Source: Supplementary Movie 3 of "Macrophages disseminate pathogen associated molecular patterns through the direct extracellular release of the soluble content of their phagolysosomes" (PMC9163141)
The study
The authors feed labelled particles, bacteria or yeast to primary mouse macrophages and follow single phagolysosomes (the mature, acidic, digestive compartments holding swallowed material) by live fluorescence imaging.

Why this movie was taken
It follows acidity and protein digestion together in the same compartments. The cells are bone marrow-derived mouse macrophages activated with interferon-gamma, which have swallowed 3.0 µm particles. Four panels: brightfield (top left); AF647SE, magenta, a stable reference marking the particles (top right); DQ Green BSA, green, a particle-bound protein that is quenched until proteases cut it into fluorescent, soluble peptides (bottom left); pHrodoSE, red, a particle-bound pH indicator that is brighter in acid (bottom right). The phagosomes are described as mature by about 90 min after uptake. The printed clock runs from 00:00 to 01:08, most likely hours:minutes; its zero may be arbitrary. Scale bar 10 µm.

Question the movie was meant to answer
How do the green and red signals of individual particle-containing compartments behave over time, relative to each other and to the magenta reference?

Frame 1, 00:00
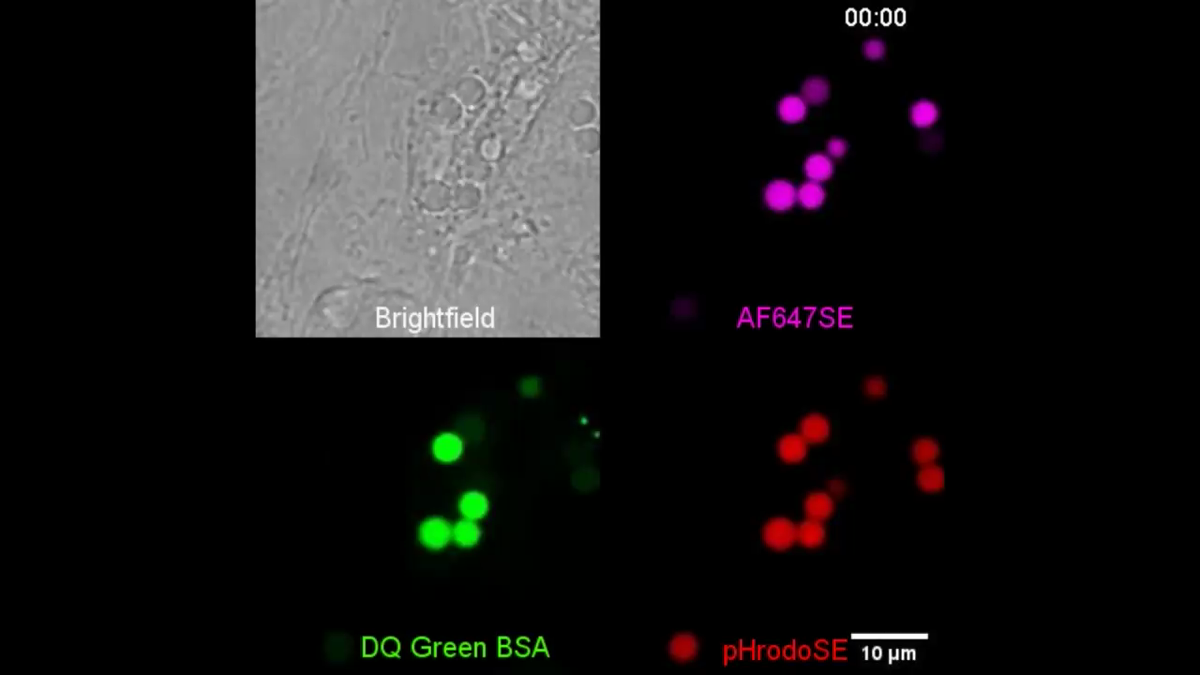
These interferon-gamma-activated macrophages have enclosed particles in membrane-bound phagosomes. Such compartments normally mature by fusing with lysosomes: the V-ATPase pumps in protons, and acid-active cathepsins cut the cargo. Here pHrodo reports acidity from the particle itself, while cathepsin-type cleavage turns DQ BSA into bright peptides that can leave the bead but should stay trapped while the compartment is closed. Followed together against AF647, the two can show whether a compartment holds its acid and its digestion products, or loses one or both, for instance by rupture, by fusion with the plasma membrane or by vesicles budding away.

At clock zero, several compartments already look like working phagolysosomes. Four particles in the granular cell body, a cluster of three and one of a nearby pair, are bright for DQ BSA, pHrodo and AF647, consistent with acidic lumens holding cleaved protein; their DQ signal is at the display maximum, so only large losses will show. Digestion is not uniform: the other member of the pair and two particles at the limit of the view, possibly in another cell, have clear pHrodo but almost no DQ signal. One of those two is nonetheless bright for AF647, so its weak DQ signal probably means little proteolysis or lost product; several others are also AF647-poor, so unequal labelling could contribute. The two tiny DQ-channel puncta nearby may be vesicles carrying peptides, or autofluorescent material. One frame cannot show whether any signal is rising or falling.

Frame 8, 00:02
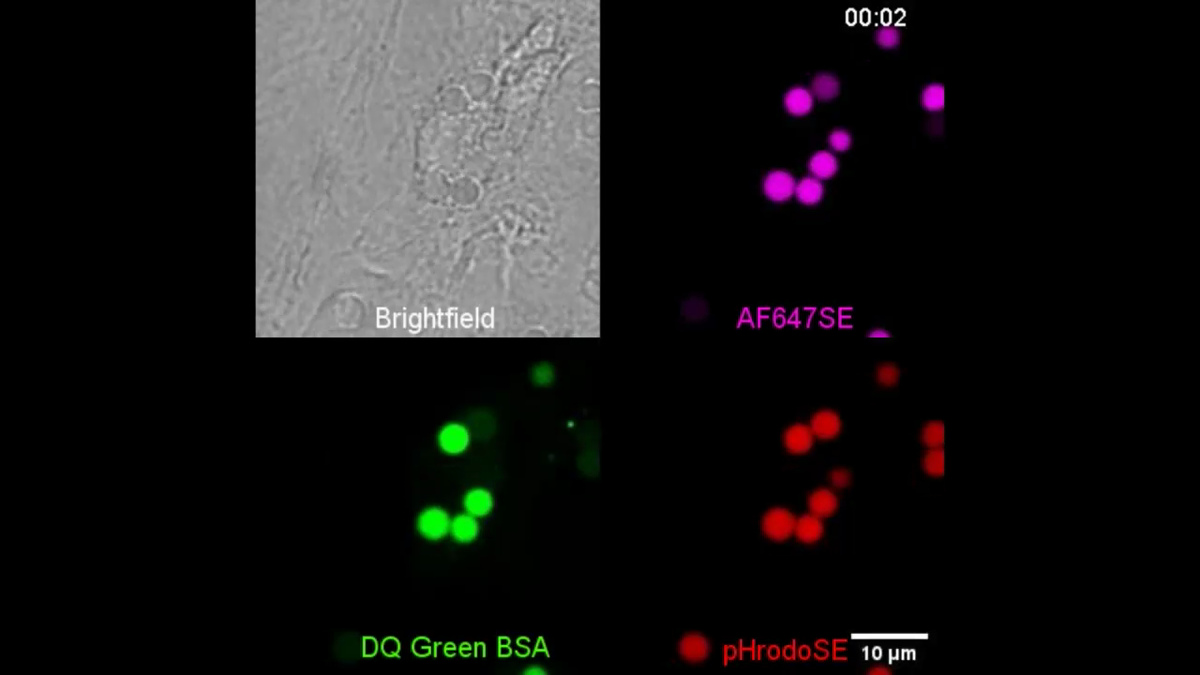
These phagolysosomes hold their acid and their digestion products over what is probably two minutes. The four DQ-bright compartments stay bright for both DQ BSA and pHrodo, with AF647 steady, so none shows a large loss; because their DQ signal is already at the display maximum, a small loss or further proteolysis would not be visible. The DQ-poor partner in the pair likewise stays pHrodo-bright, so acidity alone has not produced strong DQ fluorescence there.

The compartments shift slightly relative to one another, consistent with carriage by the cytoskeleton or cell movement, on top of some shared drift. A smaller-looking particle beside the cluster gains AF647 and pHrodo together but almost no DQ; the parallel rise points to refocusing rather than acidification. One tiny DQ punctum now stands out and lies further inward than the two seen before, but it cannot be matched to either of them across a two-minute gap, so whether it is a moving vesicle is open.

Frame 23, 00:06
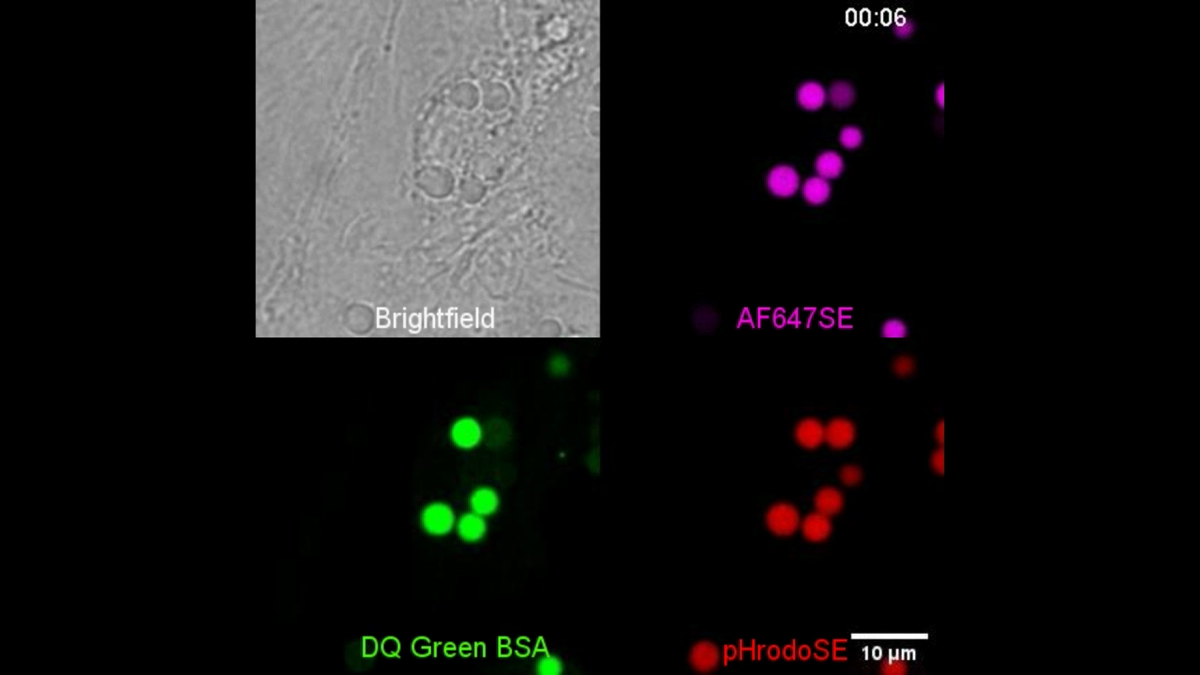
The phagolysosomes are being repositioned while their chemistry stays stable. Over about four minutes the four DQ-bright compartments keep strong DQ BSA, pHrodo and AF647 signals, so none shows a large loss of acid or peptides. The pair swings round so that its members lie level, and the large particle separates slightly from its cluster neighbour. Neighbours moving differently cannot be explained by stage drift alone; cytoskeletal pulling is likely. At 00:04 brightfield shows an angular cell border with pointed extensions, less evident at 00:06, which fits an actively remodelling membrane, though focus also changes.

The DQ-poor partner remains pHrodo-bright. The smaller particle beside the cluster is the reverse case: AF647-bright but weak for both pHrodo and DQ, so perhaps poorly acidified and digesting little, or unevenly labelled.

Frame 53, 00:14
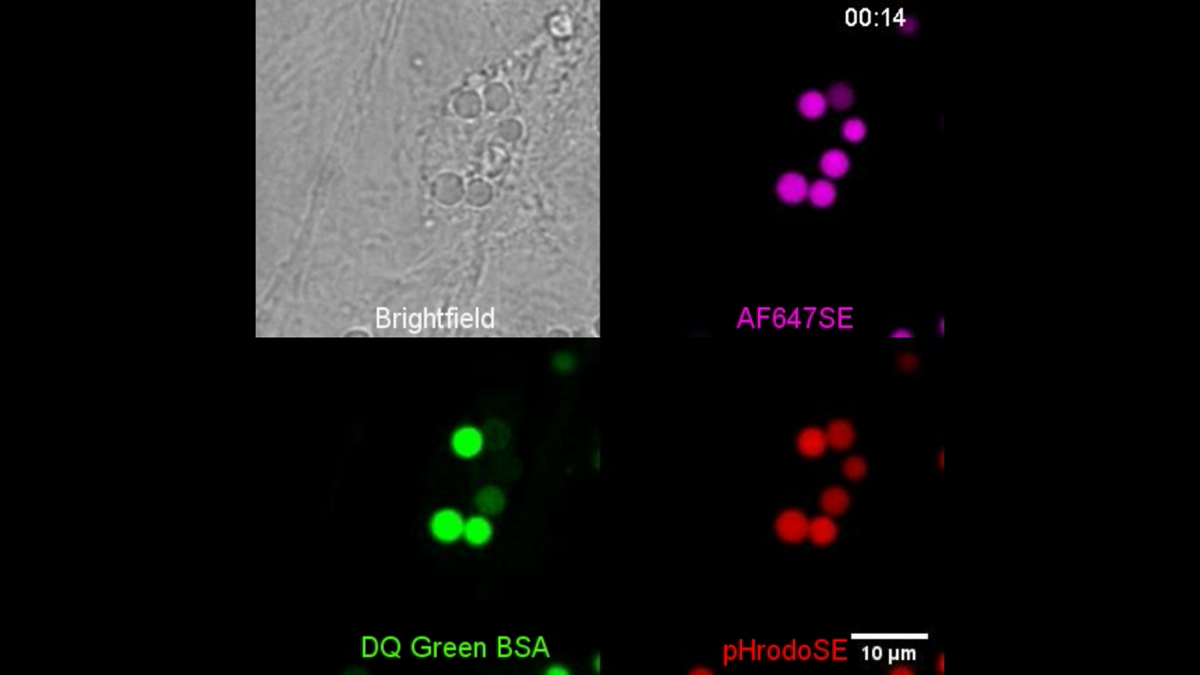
One phagolysosome in the three-particle cluster, the member nearest the pair, abruptly loses most of its digestion products and some of its acidity, probably because its membrane opens. At 00:08 it is still bright for DQ BSA, but by 00:10 that signal has collapsed and pHrodo has dimmed by about a third. Its AF647 and its neighbours' DQ persist, which argues against particle loss, defocus or bleaching. Escape of soluble peptides and protons through one shared opening explains the joint, sudden fall better than gradual vesicle budding. The opening could be a rupture into the cytosol or a brief fusion with the plasma membrane that empties the lumen outside the cell; rapid fission is also possible. No released cloud is visible and the faint DQ haze of the cell does not rise, which mildly disfavours release into the cytosol.

By 00:14 pHrodo has recovered only slightly while DQ stays low. The DQ-poor partner in the pair also loses about a quarter of its pHrodo between 00:06 and 00:12, with little change in AF647 and a small DQ dip, so it may have opened too, with few soluble peptides left to lose. The smaller particle's pHrodo and AF647 rise together, so this is probably focus rather than acidification.

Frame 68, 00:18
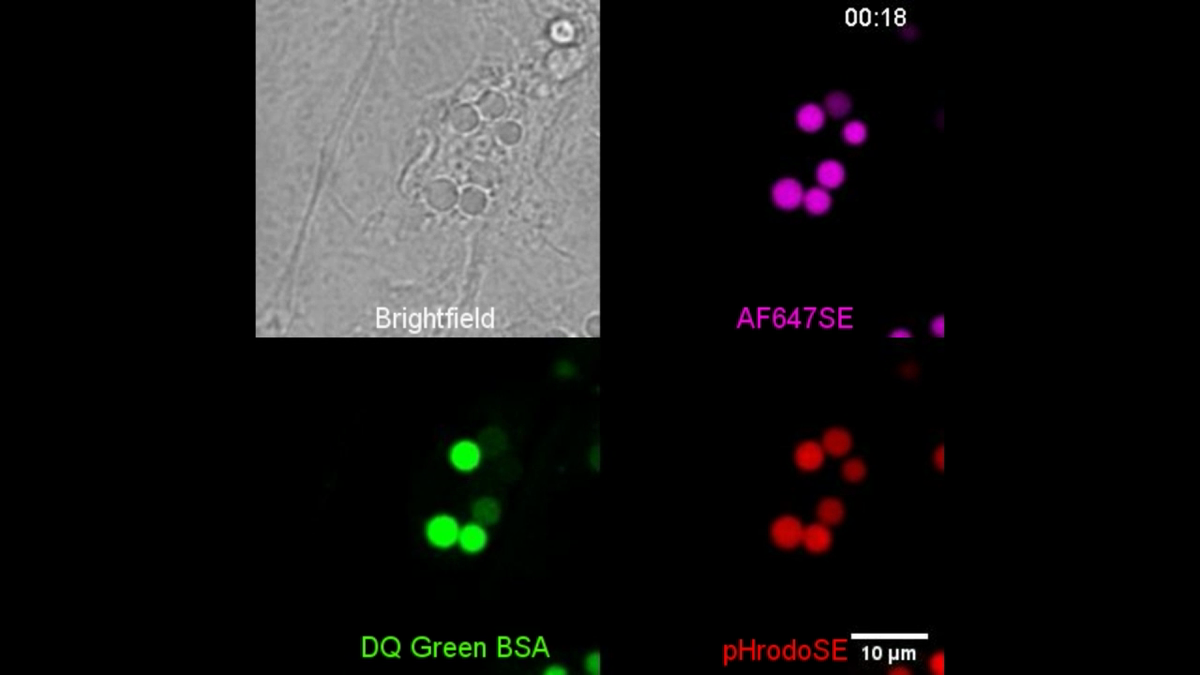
The emptied phagolysosome does not rebuild its digestion products. About eight minutes after its collapse, its DQ BSA signal is still low and perhaps slightly fainter, with AF647 steady. What remains is probably mostly cleaved protein still attached to the particle. Proteolysis may not be refilling the lumen because most substrate is already cut, because cathepsins also escaped, or because the compartment stays open.

Its pHrodo edges up to 00:16 and slips back by 00:18 while AF647 does not change, so any reacidification is small and does not last. The three still-full neighbours stay strongly DQ-bright and pHrodo-bright, so the loss is confined to one of the four DQ-bright compartments rather than a cell-wide loss of acid or protease activity.

The macrophage itself stays active: a curved membrane fold, probably a ruffle, appears along its edge by 00:18, and the phagosomes keep shifting relative to one another, the emptied one moving about 1.5 µm further from the smaller particle.

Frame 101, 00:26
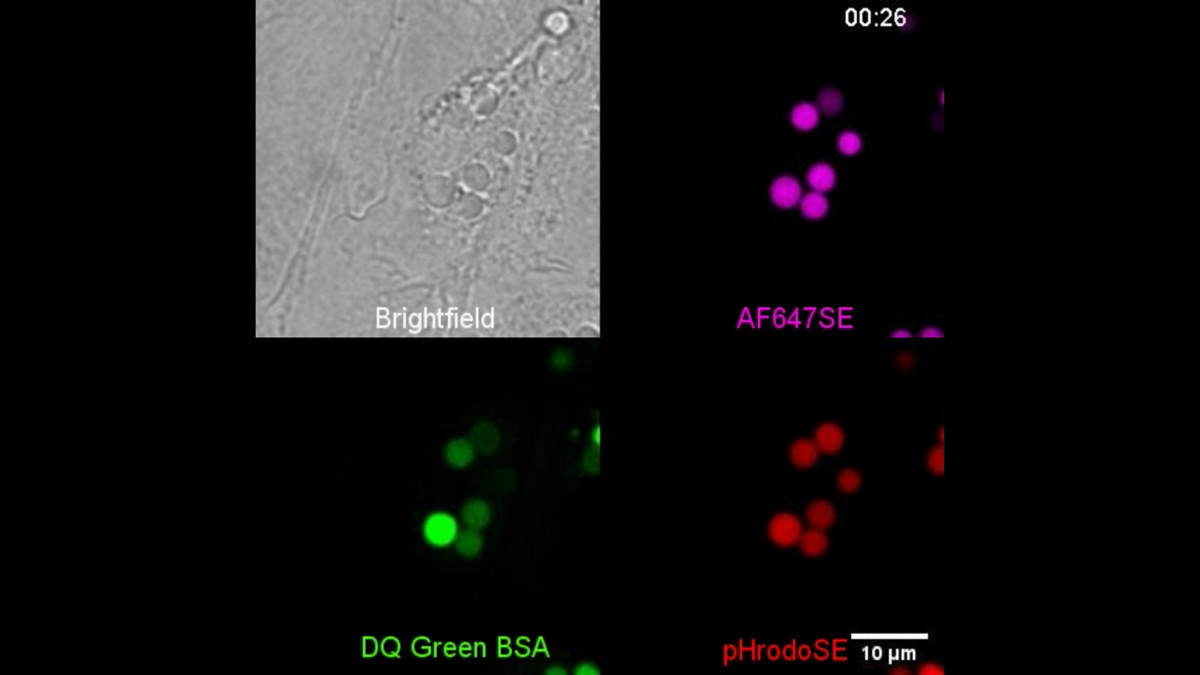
Two more phagolysosomes now lose their digestion products, one after the other, so the release recurs in this cell but each compartment opens separately. The DQ-bright member of the pair collapses between 00:18 and 00:20, and its pHrodo dims by more than a quarter at the same time. The smaller still-full compartment in the cluster is bright at 00:22, is partly drained at 00:24 and has fallen low by 00:26, again with weaker pHrodo. AF647 persists in both and the large neighbour stays bright for DQ and pHrodo, which argues against particle loss or bleaching. An opening that passes peptides and protons remains likeliest, whether a rupture or a fusion with the plasma membrane. The intermediate step suggests slower drainage, perhaps through a narrow pore, or a collapse caught midway.

All three drained compartments settle at a similar dim DQ level, as expected if bead-bound cleaved protein remains, and none refills. Their pHrodo is reduced but not lost, which could mean surviving acidity, though the signal is uncalibrated and pHrodo need not be dark at neutral pH. The DQ-poor partner of the pair brightens somewhat in pHrodo from 00:20 to 00:24 while its AF647 does not, so it may be regaining some acid as its neighbour loses it.

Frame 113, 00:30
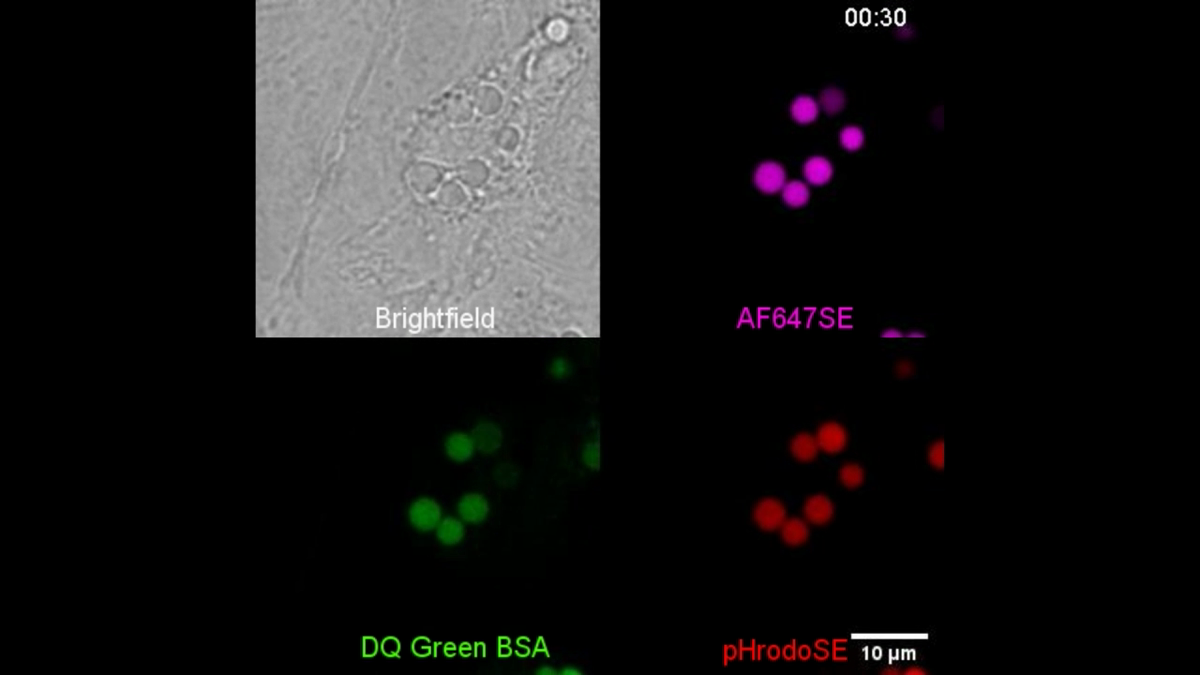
The last of the four DQ-bright phagolysosomes, the large one, now loses its digestion products. The loss has begun by 00:28: its pHrodo is already down by about a sixth and its DQ edge has dimmed, although the centre is still at the display maximum. By 00:30 DQ has fallen to the dim level of its neighbours and pHrodo to about 70 percent of its 00:26 value, while AF647 barely changes, again fitting an opening that passes both peptides and protons.

As the large compartment starts to empty, its small, already-drained neighbour brightens in DQ by about two thirds at 00:28, with a little more pHrodo, and is dim again by 00:30. Its AF647 does not rise and the other drained particles stay level, so focus is an unlikely cause. Transfer of peptides from the adjoining large compartment through a brief connection is plausible; fusion with other peptide-filled vesicles could do the same. Either way, this compartment was closed enough to hold peptides for a moment, and then lost them a second time.

With all four now drained at different times, a shared cell state that favours opening is plausible, although each compartment gives way separately. The cluster also spreads apart over this interval, so mechanical strain could contribute, but the movie cannot show cause.

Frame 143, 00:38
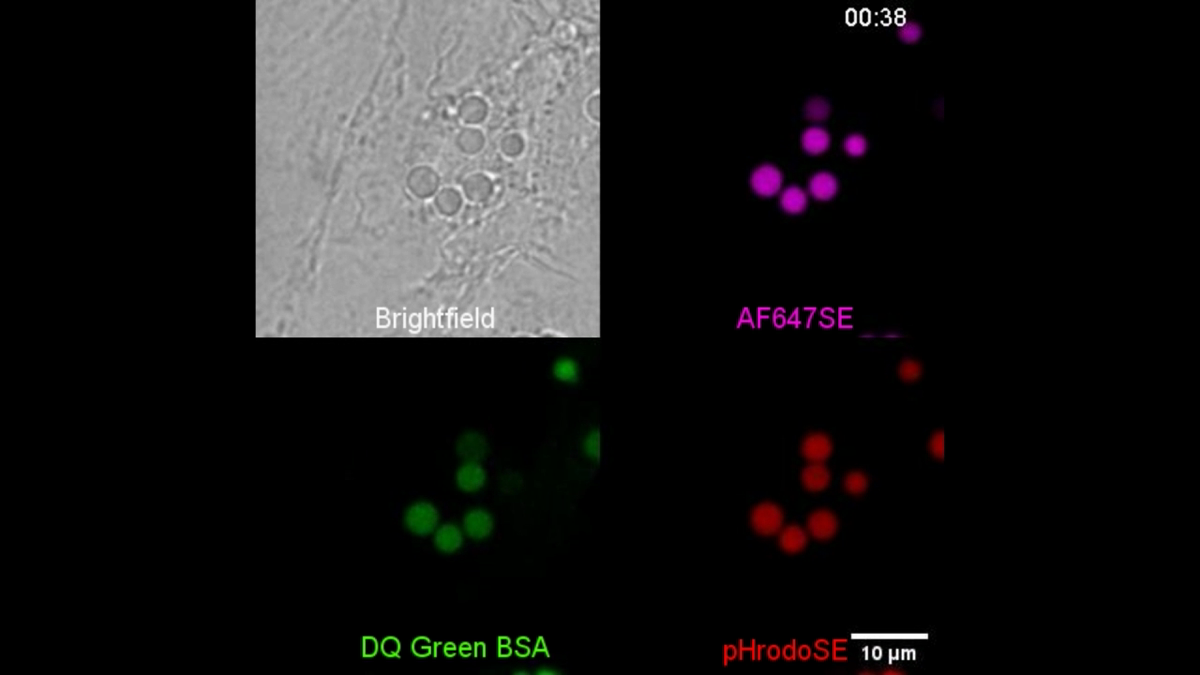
The drained phagolysosomes stay drained, but the first one to empty shows that acidity can come and go without peptides. All four keep a low DQ BSA signal that drifts slightly lower rather than recovering, so none shows fresh peptide accumulating over these eight minutes. AF647 fades gently in all of them, as bleaching would do, and residual loss could add to the slow DQ decline, unlike the earlier abrupt steps.

The cluster member nearest the pair brightens in pHrodo to a peak at 00:34, about 30 percent above its level at 00:26 to 00:28, and drops back by 00:36, while AF647 changes little and its two cluster neighbours stay level. Closure with renewed proton pumping, followed by a second opening, would explain this; with no stored peptides, DQ has little to lose. The signal is uncalibrated, so the size of the pH change is unknown.

The pair pivots until its DQ-poor partner lies on the far side from the cluster, and it moves closer to the other particles, probably through cytoskeletal traction or cell reshaping. Changing membrane folds beside the cluster also suggest the cell is still active, so these losses have not been followed by obvious cell collapse. The distant particle gains DQ, pHrodo and AF647 together, pointing to refocusing rather than new digestion.

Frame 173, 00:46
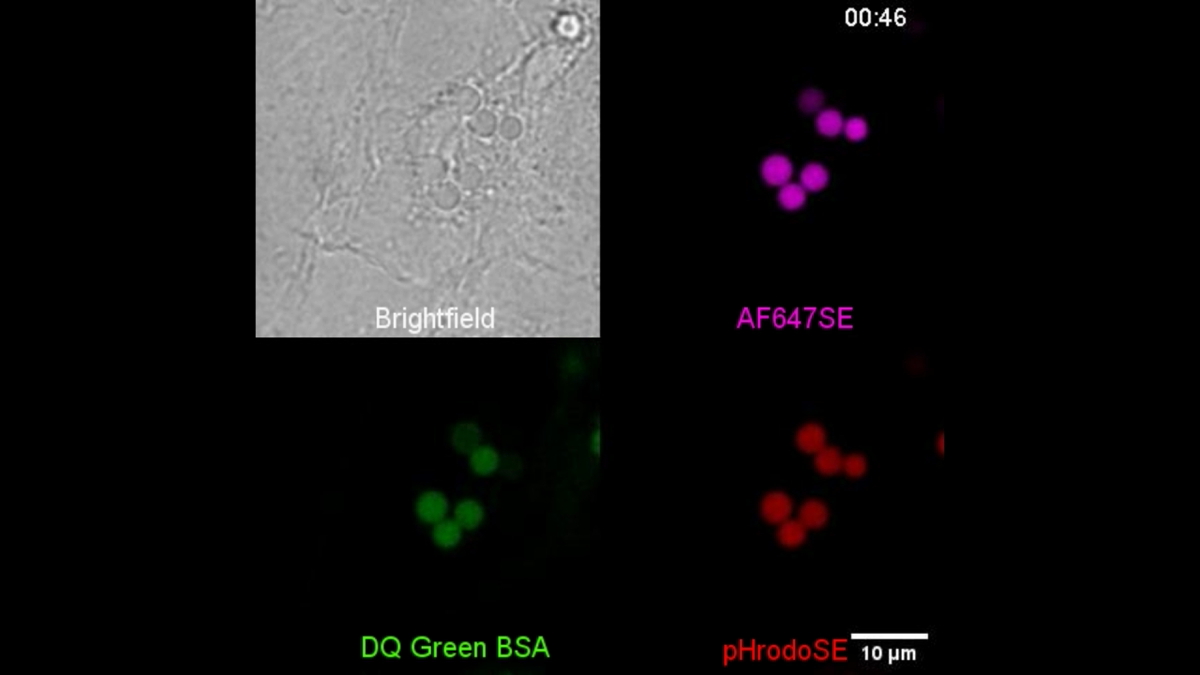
The macrophage keeps rearranging its drained phagolysosomes without restoring their digestion products. The three-particle cluster closes from an open arc into a compact triangle between 00:42 and 00:46, while the smaller AF647-bright particle closes its gap with the pair and ends up against it. These opposing local movements probably reflect motor-driven transport or squeezing by the changing cell body. Contact does not show that the compartments have fused: the smaller particle stays almost DQ-negative.

All four drained compartments keep low DQ BSA with stable AF647, so about sixteen minutes after the last collapse there is still no net refilling. Their pHrodo persists, with at most a slight rise in the pair and smaller particle, too small to establish reacidification. The cell's thin border becomes angular and extended by 00:46, suggesting continued protrusion.

The distant particle loses and partly regains all three signals together and looks highly refractile, strengthening the case for a focus change rather than leakage.

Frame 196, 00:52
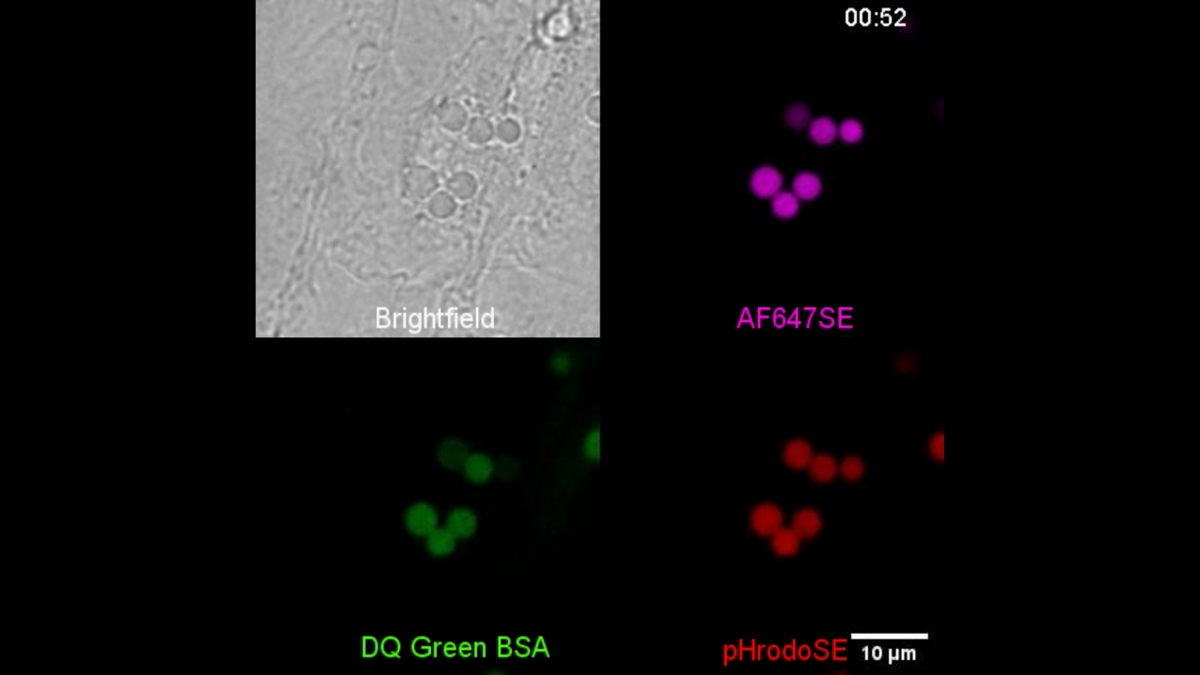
The macrophage keeps its drained phagolysosomes moving, but none rebuilds its digestion products. The DQ-poor partner is carried almost 2 µm relative to its neighbour, so the pair and the smaller particle swing almost into a line, while the three-particle cluster travels more as a unit. This local difference exceeds shared drift and fits motor-driven transport or cell reshaping. The smaller particle stays against the pair and remains almost DQ-negative, so the contact still gives no sign of content mixing.

All four drained compartments keep low DQ BSA with AF647 essentially steady, about 22 minutes after the last collapse. Most particle outlines sharpen in brightfield without DQ brightening, so defocus is unlikely to explain the low signal. Fresh cleavage is probably slight, or its peptides still escape. The large compartment and the third cluster member brighten by roughly a tenth in pHrodo by 00:52 while AF647 stays level, possibly the start of reacidification, but the change is small; the pair member and the smaller particle show none. The cell's angular border also softens into a curve, suggesting it is still remodelling.

